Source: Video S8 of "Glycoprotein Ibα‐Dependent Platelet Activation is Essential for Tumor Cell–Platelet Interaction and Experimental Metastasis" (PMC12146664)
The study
The authors inject B16F10 mouse melanoma cells into the bloodstream of mice and image the lungs of living animals by spinning disk intravital microscopy. They test what the platelet receptor GPIbα, its cytoplasmic tail and the kinase PKCα do in how platelets and tumor cells interact.

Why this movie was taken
If it is Video S8, it shows the lung of a wild-type mouse 6 hours after injection, as the comparison for mice lacking PKCα (Video S9). Genotype and time after injection are not printed in the frames. Red is the platelet (thrombus) signal; green is most likely the GFP-labelled B16F10 cells. The faint purple channel is not explained. Single panel. The printed clock runs from 0 to about 4 min 57 s, over 100 frames (about 3 s apart). Scale bar 10 µm.

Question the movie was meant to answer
Where are platelets and tumor cells in relation to each other in the living lung, and does this change during the recording?

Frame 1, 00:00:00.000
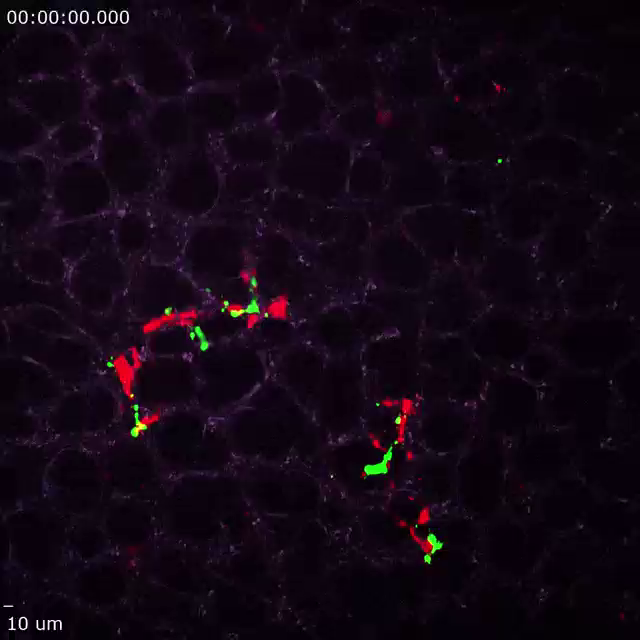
The living mouse lung is a foam of air-filled alveoli wrapped in capillaries only a few micrometres wide. Here the alveoli are dark, rounded spaces, outlined by a faint unexplained channel that probably marks vessel or septal tissue. Blood-borne melanoma cells are larger than these capillaries, so they typically lodge there. Platelets use GPIbα to catch von Willebrand factor and other ligands, then signal, partly through PKCα, to activate and aggregate. In other work, a platelet coat shields tumor cells from shear and natural killer cells. The experiment asks whether this signaling governs platelet–tumor contact.

Platelets have already built thrombi: their signal forms solid bands and wedges, tens of micrometres long and far larger than single platelets, that follow the walls between alveoli as if filling vessel segments. The presumed GFP-labelled tumor material lies mostly beside or at the ends of these thrombi, with small areas of overlap that at this resolution show closeness, not proven binding. Some tumor pieces are elongated or branched, as if molded by the capillaries; the small dots are probably fragments or thin parts of cells leaving the focal plane. Association is incomplete: one tumor dot sits apart from any platelets, and most alveolar walls carry neither signal. Whether the thrombi are stable or still growing, one frame cannot tell.

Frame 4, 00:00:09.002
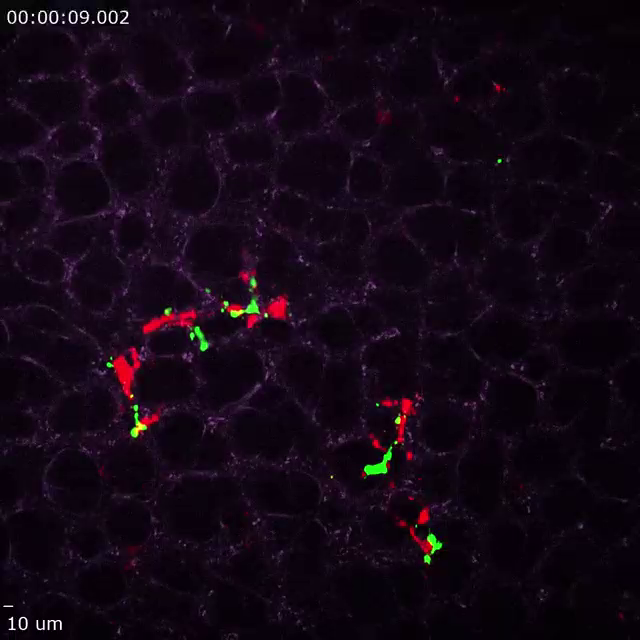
Platelet thrombi and tumor material stay put over these 9 seconds: every band, wedge and tumor piece keeps its shape and its neighbours, including the tumor dot that sits apart from any platelets. In other work, blood crosses a lung capillary in roughly a second, so anything drifting freely should have left. These structures are therefore held in place, either wedged in narrow segments or stuck to the wall or to each other. The frames cannot separate these, nor show whether blood still flows past, because plasma and red cells are not identifiably labelled.

The thrombi neither visibly gain platelets at their edges nor shed pieces, which argues against fast growth or break-up now, though slow exchange of single platelets would go unnoticed. The opening frames are heavily compressed, so small faint particles could also be missed here, and the sharper specks along the alveolar walls reflect recovering image quality rather than a tissue response.

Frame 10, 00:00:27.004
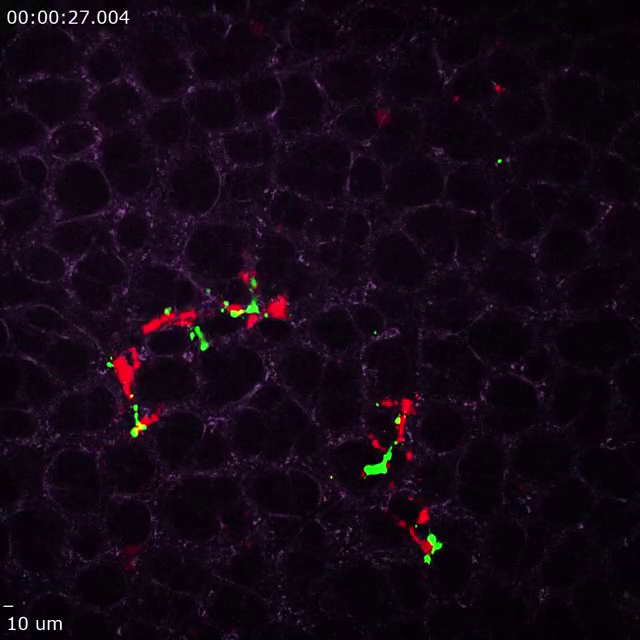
The arrested thrombi and tumor pieces hold their positions for a full 27 seconds, with no visible growth, shedding or change in overlap, so platelet–tumor contacts here look settled on this time scale. Firm wedging, cohesion between platelets or an absence of flow could each explain this.

The candidate events are small. A faint tumor-channel speck, a few micrometres across at most, is absent at 15 seconds, shows at 18 seconds and is still there at 27 seconds, beside an alveolar wall some 75 µm from the nearest thrombus and without visible platelets. It is much smaller than a whole melanoma cell, so it is probably a fragment. A platelet-sized signal becomes visible at the same moment in another alveolar wall, about 70 µm from the nearest large thrombus, and also stays. Both may have arrived with the blood and lodged, or moved into the focal plane; no path is visible, and the compressed opening of the recording may have hidden weak signals present earlier.

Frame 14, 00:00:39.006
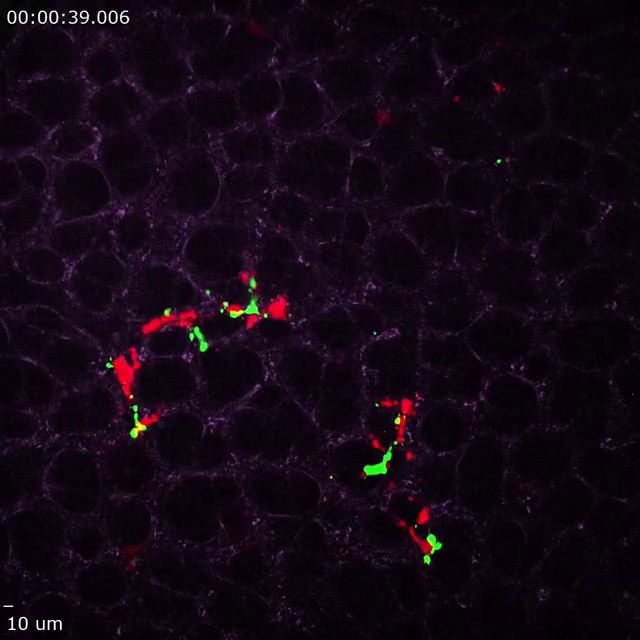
The platelet thrombi and tumor pieces remain arrested through 39 seconds, each keeping its outline, its neighbours and its small areas of overlap, so this interval adds duration rather than a new event. Active platelet recruitment would probably have begun to thicken or extend the thrombus edges, and none do so visibly. This fits aggregates that have already consolidated, though slow remodelling over minutes remains possible.

The faint tumor-channel speck far from the thrombi is still beside the same alveolar wall, at least 20 seconds after it was noted. That makes a particle merely passing in the blood unlikely and favours something lodged or resident in the tissue, but does not settle how it got there. Like the brighter isolated dot, it has gathered no detectable platelets. Both may be fragments too small to trigger aggregation, or may carry platelets too few to detect; autofluorescence is also possible for the faint one.

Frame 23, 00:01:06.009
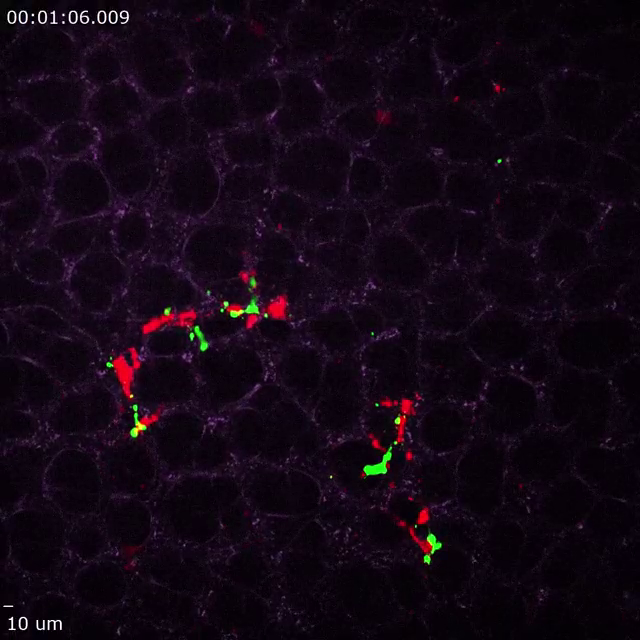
The platelet thrombi and the larger tumor pieces still sit side by side as a settled assembly past one minute, with no visible growth, shedding or new contact. Their edges gain no platelets, which adds to the case for consolidated aggregates.

Platelets do appear away from them. At about 54 seconds a platelet signal a few micrometres across shows in the wall between two alveoli, about 50 µm from the nearest large thrombus and 25 µm from the elongated tumor piece, and it stays through 1 min 6 s. The wall around it does not change, so a platelet or tiny aggregate has probably lodged there, although one moving up from below the focal plane would look the same. A few other platelet-sized signals show along distant walls. None visibly joins a thrombus or reaches the isolated tumor dots.

The faint, distant tumor-channel speck flickers back and forth by 2–3 µm between successive frames without a net course. This fits a particle held loosely beside the alveolar wall and gives no evidence of steady transport.

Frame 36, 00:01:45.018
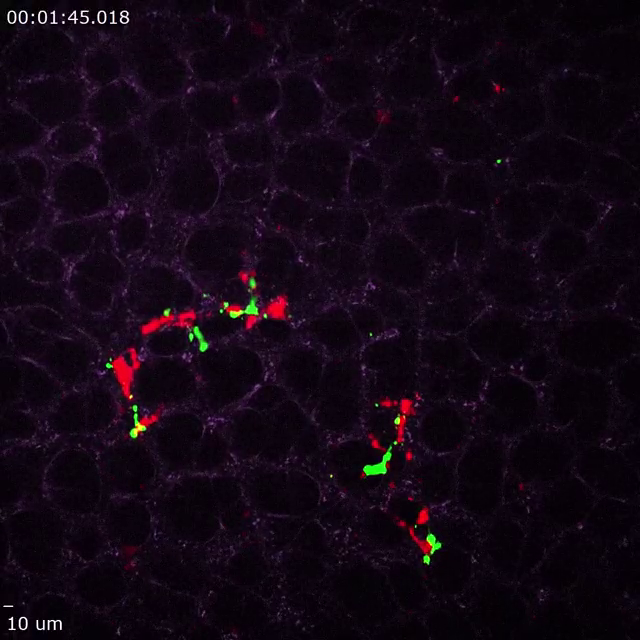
The platelet thrombi and large tumor pieces stay in place together through 1 min 45 s, with no visible thickening, shedding or new overlap, so the contacts look consolidated rather than actively forming.

A small tumor-channel dot just outside the upper thrombus behaves differently. It holds its place for the first 20 seconds or so, then lies about 4 µm away by the end, while the adjacent thrombus and alveolar walls shift by less than 1 µm. This looks like a loosely attached fragment or thin cell process being repositioned. Flow, a retracting process or an unseen phagocyte could move it; a small focus change is less likely but not excluded. It gains no visible platelet partner.

The more distant speck shifts only 1–2 µm, no more than its usual flicker. The platelet signal that showed at about 54 seconds in the wall between two alveoli is still in the same place, so it has lodged rather than passed. Other faint platelet-sized signals still come and go, perhaps as platelets pass or leave focus, but none is seen joining a thrombus.

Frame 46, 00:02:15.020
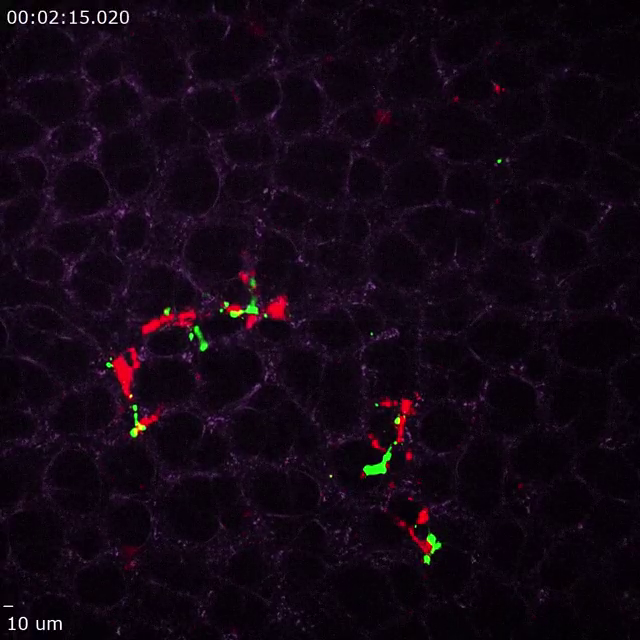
The platelet thrombi and large tumor pieces remain a stable assembly through 2 min 15 s, with no visible thickening, shedding or new overlap. Nothing suggests that platelets are still being recruited to the tumor surface at a detectable rate, although exchange within the aggregates would not show.

The platelet signal lodged in the wall between two alveoli about doubles in brightness by 2 min and keeps its place. More platelets may have joined it, or it may have moved closer to focus; either way it stays small and separate from the thrombi.

The small loose tumor-channel dot beside the upper thrombus makes no further clear sideways step but fades over about 20 seconds, while the neighbouring tumor pieces stay similarly bright. A uniform focus change therefore explains it poorly. The dot probably shifted in depth, as a loosely held fragment or thin cell process could, but a slight local tilt of the tissue is also possible. Its dimming does not show that it was destroyed or taken up.

The more distant speck and the brighter isolated tumor dot both stay put, and neither gains visible platelets.

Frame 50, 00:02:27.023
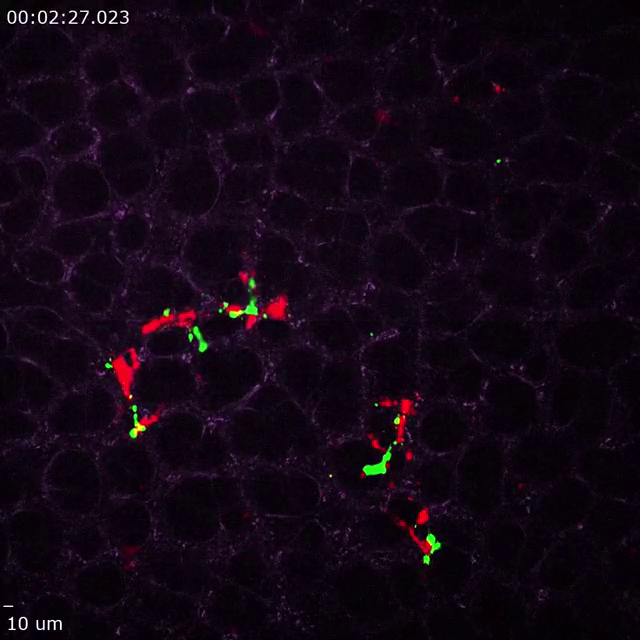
The platelet thrombi and the larger tumor pieces stay side by side through 2 min 27 s, with no visible recruitment, shedding or new overlap over these 12 seconds. This extends the evidence for settled contacts but does not separate adhesion from wedging.

A row of tumor-channel beads runs between the tip of the wedge-shaped thrombus and the mixed platelet–tumor cluster below it, and the beads keep their spacing. Fragments drifting in flowing blood would separate or move on, so these are probably parts of one thin, stretched cell, or pieces lodged in the same capillary segment. Intact membrane between the beads could lie out of focus or be too thin to detect.

The loose dot beside the upper thrombus is now barely detectable, with no clear return or further step. The isolated tumor dots stay in place without gaining visible platelets, so association remains incomplete.

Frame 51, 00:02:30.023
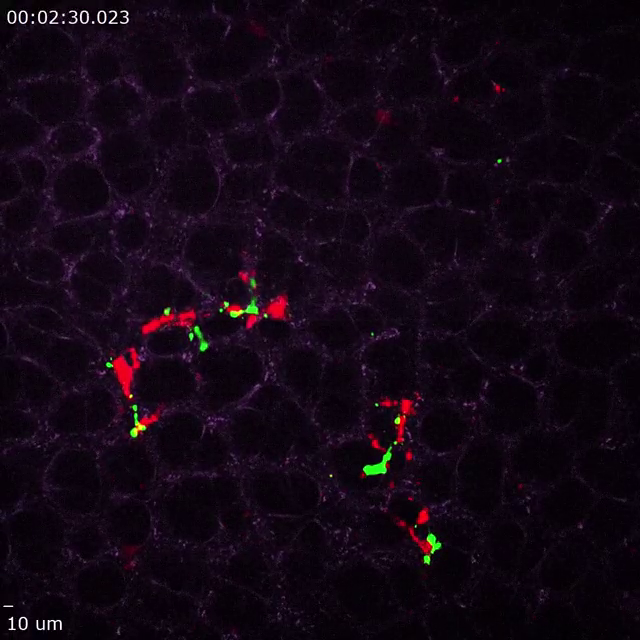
The platelet thrombi and larger tumor pieces remain a settled assembly over these 3 seconds, with no visible platelet recruitment, shedding or new overlap. The tumor beads between the wedge-shaped thrombus and the cluster below keep their spacing, which still fits one stretched cell or pieces lodged in the same segment.

Tumor pieces far apart in the lung, the platelet bands and the alveolar walls all shift in the same direction, by less than 1 µm, with the bright isolated dot moving most. Separate cells would not be expected to migrate in step with the tissue around them. Slight breathing or heartbeat motion of the lung is the likelier cause, so steps of about 1 µm or less should not count as cell movement.

The isolated tumor dots still gain no visible platelets, so platelet–tumor association remains incomplete.

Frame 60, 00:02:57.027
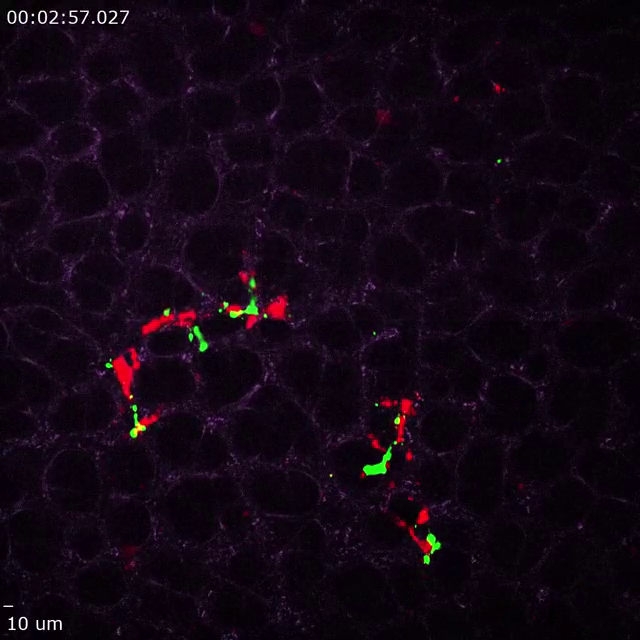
The platelet thrombi and larger tumor pieces remain a settled assembly through 2 min 57 s. The wedge-shaped thrombus, its trailing tumor beads and the mixed cluster below keep their spacing and overlap. The upper thrombus looks slightly more notched along its length, but this is no more than flicker between exposures, so it is not evidence of break-up.

The faint, distant tumor-channel speck now lies roughly 2–3 µm from where it was, while the bright isolated dot has shifted by less than 1 µm, in the opposite direction. Shared tissue motion explains this poorly, so the speck probably has some local freedom, as a tethered fragment nudged by flow or held by an unseen cell might. A change in which part of it is in focus remains possible.

A very faint tumor-channel dot is still detectable near the upper thrombus, probably the loose one that dimmed earlier, which would fit a change of depth rather than destruction. Neither small particle gains visible platelets.

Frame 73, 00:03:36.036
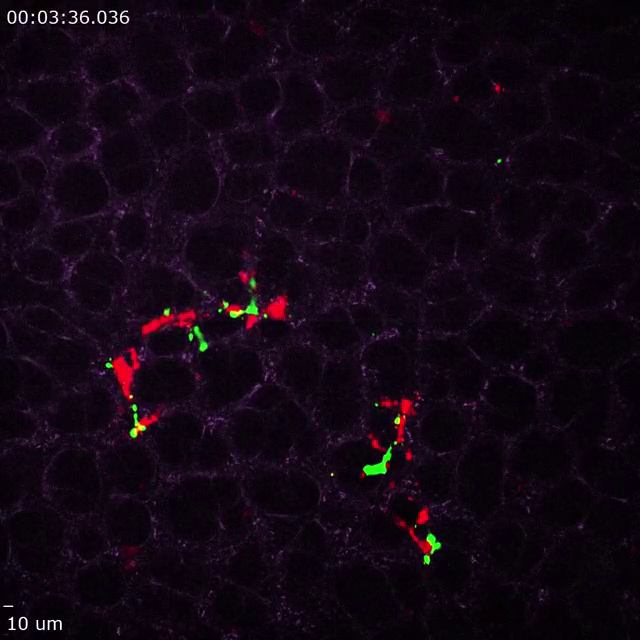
The large platelet thrombi and tumor pieces stay arrested side by side through 3 min 36 s, with no visible thickening, shedding or new overlap. The notches in the upper thrombus look partly filled again, without any lasting gain in its width, which supports reading them as flicker rather than break-up. Platelet-sized signals along distant alveolar walls brighten or dim in place, one of them clearly during this interval, but none visibly joins a thrombus.

The loose tumor-channel dot near the upper thrombus brightens roughly twofold and lies about 2 µm back toward where it began. The surrounding tissue moves less than 1 µm and bleaching cannot brighten a signal, so the dot has probably come back toward the focal plane on a loose tether. The farther speck shifts by less than 2 µm, within its usual flicker.

One tiny dot, about 35 µm from the nearest large tumor piece, has carried both tumor and platelet signal since the recording began. It creeps 1–2 µm here with the two signals moving as one and keeping the same proportion. It could be a tumor fragment with attached platelets, but the fixed proportion fits autofluorescent debris at least as well.

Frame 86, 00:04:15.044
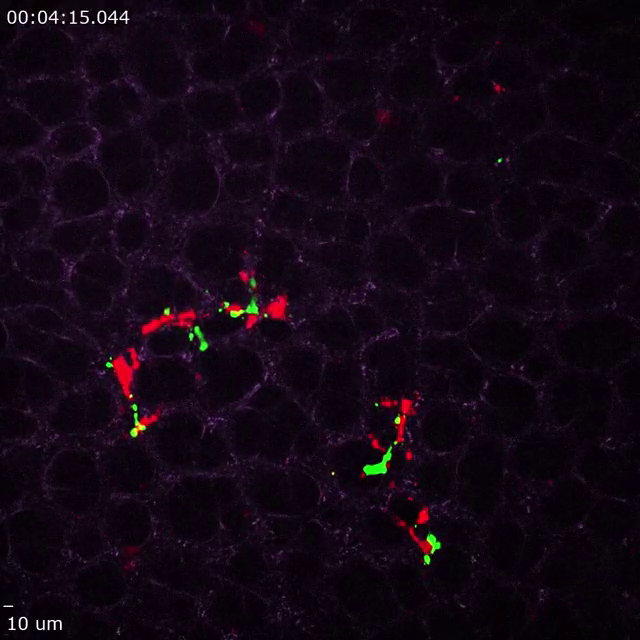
The platelet thrombi and large tumor pieces remain arrested through 4 min 15 s, keeping their outlines and areas of overlap. No platelets visibly join their edges. Contacts that persist this long without thickening fit consolidated aggregates, though adhesion, wedging and local lack of flow remain possible. A new platelet-sized signal shows in a distant alveolar wall from just after 4 min, more than 100 µm from the large thrombi, so platelets still seem to reach and stall in this capillary bed.

The faint, distant tumor-channel speck vanishes for one frame at about 3 min 45 s, returns in the same place and is gone from about 3 min 57 s, while the larger tumor pieces and the alveolar wall beside it hardly change. Blinking out and back suggests that the particle itself moved in depth and finally left the focal plane; it could also have been carried off, and no departure path is visible. Bleaching would not bring it back.

The tiny dot with both tumor and platelet signal keeps both within about 2 µm of its earlier place, so chance overlap with a passing platelet is unlikely. A platelet-bearing tumor fragment or autofluorescent debris still fits.

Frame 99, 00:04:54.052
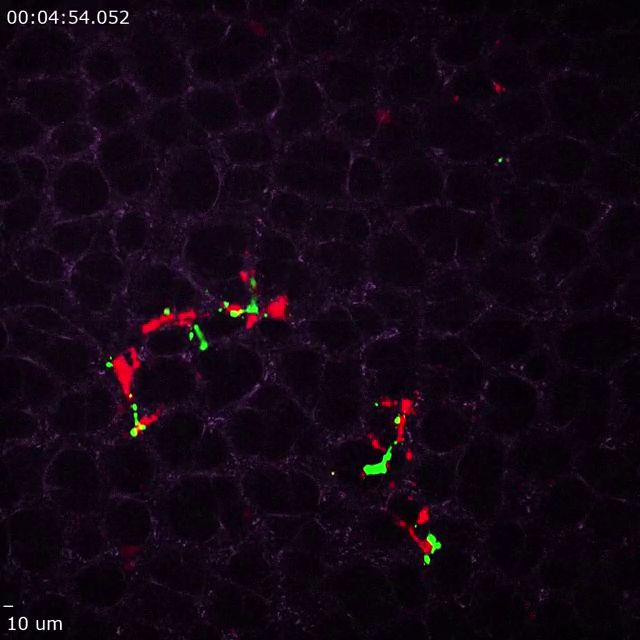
The platelet thrombi and large tumor pieces end the recording as they began, side by side in the alveolar walls. The wedge-shaped thrombus, its tumor beads and the mixed cluster below keep their spacing, and no thrombus visibly thickens, sheds or gains overlap. The elongated tumor piece below the upper thrombus keeps its outline; tumor signal as a whole has dimmed slightly since the start, as bleaching would do, so nothing points to retraction.

The faint loose dot beside the upper thrombus and the tiny dot with both signals stay in place, so both are probably lodged or tethered. I cannot make out the distant speck again, and its fate stays open.

Over nearly five minutes, platelets and tumor material are thus mostly neighbours with limited overlap, and their main arrangement is essentially fixed. Platelets are not wholly still elsewhere: the small deposit that showed at 54 seconds has stayed in its alveolar wall for four minutes, and a small platelet piece among the lower thrombi has crept about 6 µm. Contact at the large aggregates probably formed before imaging, and any turnover there is slower than this window or hidden within them. Whether GPIbα or PKCα signaling maintains it needs the comparison with mutant mice.

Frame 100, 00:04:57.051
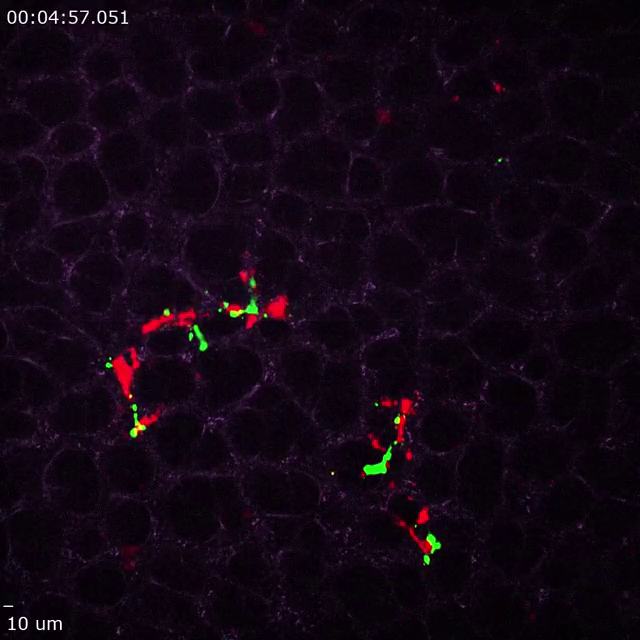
The platelet thrombi and tumor pieces do not visibly change in these last 3 seconds. The wedge-shaped thrombus, its tumor beads and the mixed cluster below keep their spacing and small overlaps, and no thrombus gains or loses platelets. The elongated tumor piece below the upper thrombus keeps its shape, so nothing supports retraction. The bright isolated tumor dot looks slightly smaller, but this is within flicker, and it still has no detectable platelets. The tiny dot with both signals and the small platelet deposit between two alveoli also stay in place.

The movie ends with platelets and tumor material arrested next to each other, which separate wedging in the same capillary network could produce without a bond between them. Platelet adhesion to tumor cells remains plausible from other work. Testing it here would need labelled flow, finer depth resolution and the PKCα-deficient comparison.

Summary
Blood-borne melanoma cells tend to lodge in the lung's narrow capillaries, where platelets can bind ligands through GPIbα, become activated and aggregate. In this movie, platelets had already built thrombi tens of micrometres long within the alveolar walls by 0:00. Presumed tumor material lay beside them or at their ends, some of it stretched or beaded as if molded by the vessels. From 0:00 to 4:57 the thrombi and larger tumor pieces stayed arrested, and the area of each large thrombus held steady, with no visible growth, shedding or new overlap. Another recording from this study shows platelet area growing many-fold within six minutes, so growth on that scale would have been seen. These aggregates therefore look consolidated, although slow platelet exchange would be missed.

Only small particles changed. A platelet signal appeared at 0:54 in a wall between two alveoli, about 50 µm from the nearest large thrombus, brightened by 2:00 and stayed to the end. Others came and went along distant walls. A loose tumor-channel dot beside the upper thrombus shifted about 4 µm by 1:45, faded by 2:27, then brightened and came back close to its starting site by 4:57, which fits a tethered fragment moving in and out of focus. A distant speck, first seen at 0:18, flickered within a few micrometres and was gone by 3:57, probably from the focal plane.

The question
The movie answers partly. Platelets and most tumor material are close neighbours with limited overlap, as 0:00 and 0:39 show best. Association is incomplete: the bright isolated tumor dot has no detectable platelets at any time. Comparing 0:00, 2:27 and 4:57 shows clearly that the main arrangement does not change within five minutes, even though single platelets or tiny aggregates still appear and lodge elsewhere.

The movie cannot show whether platelets bind the tumor cells or are wedged beside them, because depth resolution is limited and flow is unlabelled. It also misses how the contacts formed. Genotype and time after injection are not printed, so this movie alone says nothing about PKCα or GPIbα. The recording that is probably the PKCα-deficient partner shows less than a tenth of the platelet area and about a third of the tumor area, still side by side; one field of each cannot separate genotype from where the camera pointed.

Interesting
1. Some platelet patches away from the main thrombi persist from 0:00 to 4:57 without visible tumor material, and one new deposit joined them at 0:54. They could be small thrombi, single lodged platelets, or coats on tumor cells out of focus. Persistence is fairly certain, the cause is not. Deep z-stacks and mice without tumor cells would help.

2. Tumor beads keep their spacing between the wedge-shaped thrombus and the cluster below. They may be one stretched cell or fragments trapped in one segment. The pattern is clear, continuity unknown. A membrane dye, high-resolution z-stacks and a death marker could separate these.

3. Thrombi seem to fill vessel segments, with tumor pieces often at their ends. A lodged cell might stall flow and let platelets accumulate, or a thrombus might trap the cell. This is a guess. Labelled plasma would show flow, imaging from injection would show which arrives first, and rigid beads would test whether blockage alone suffices.

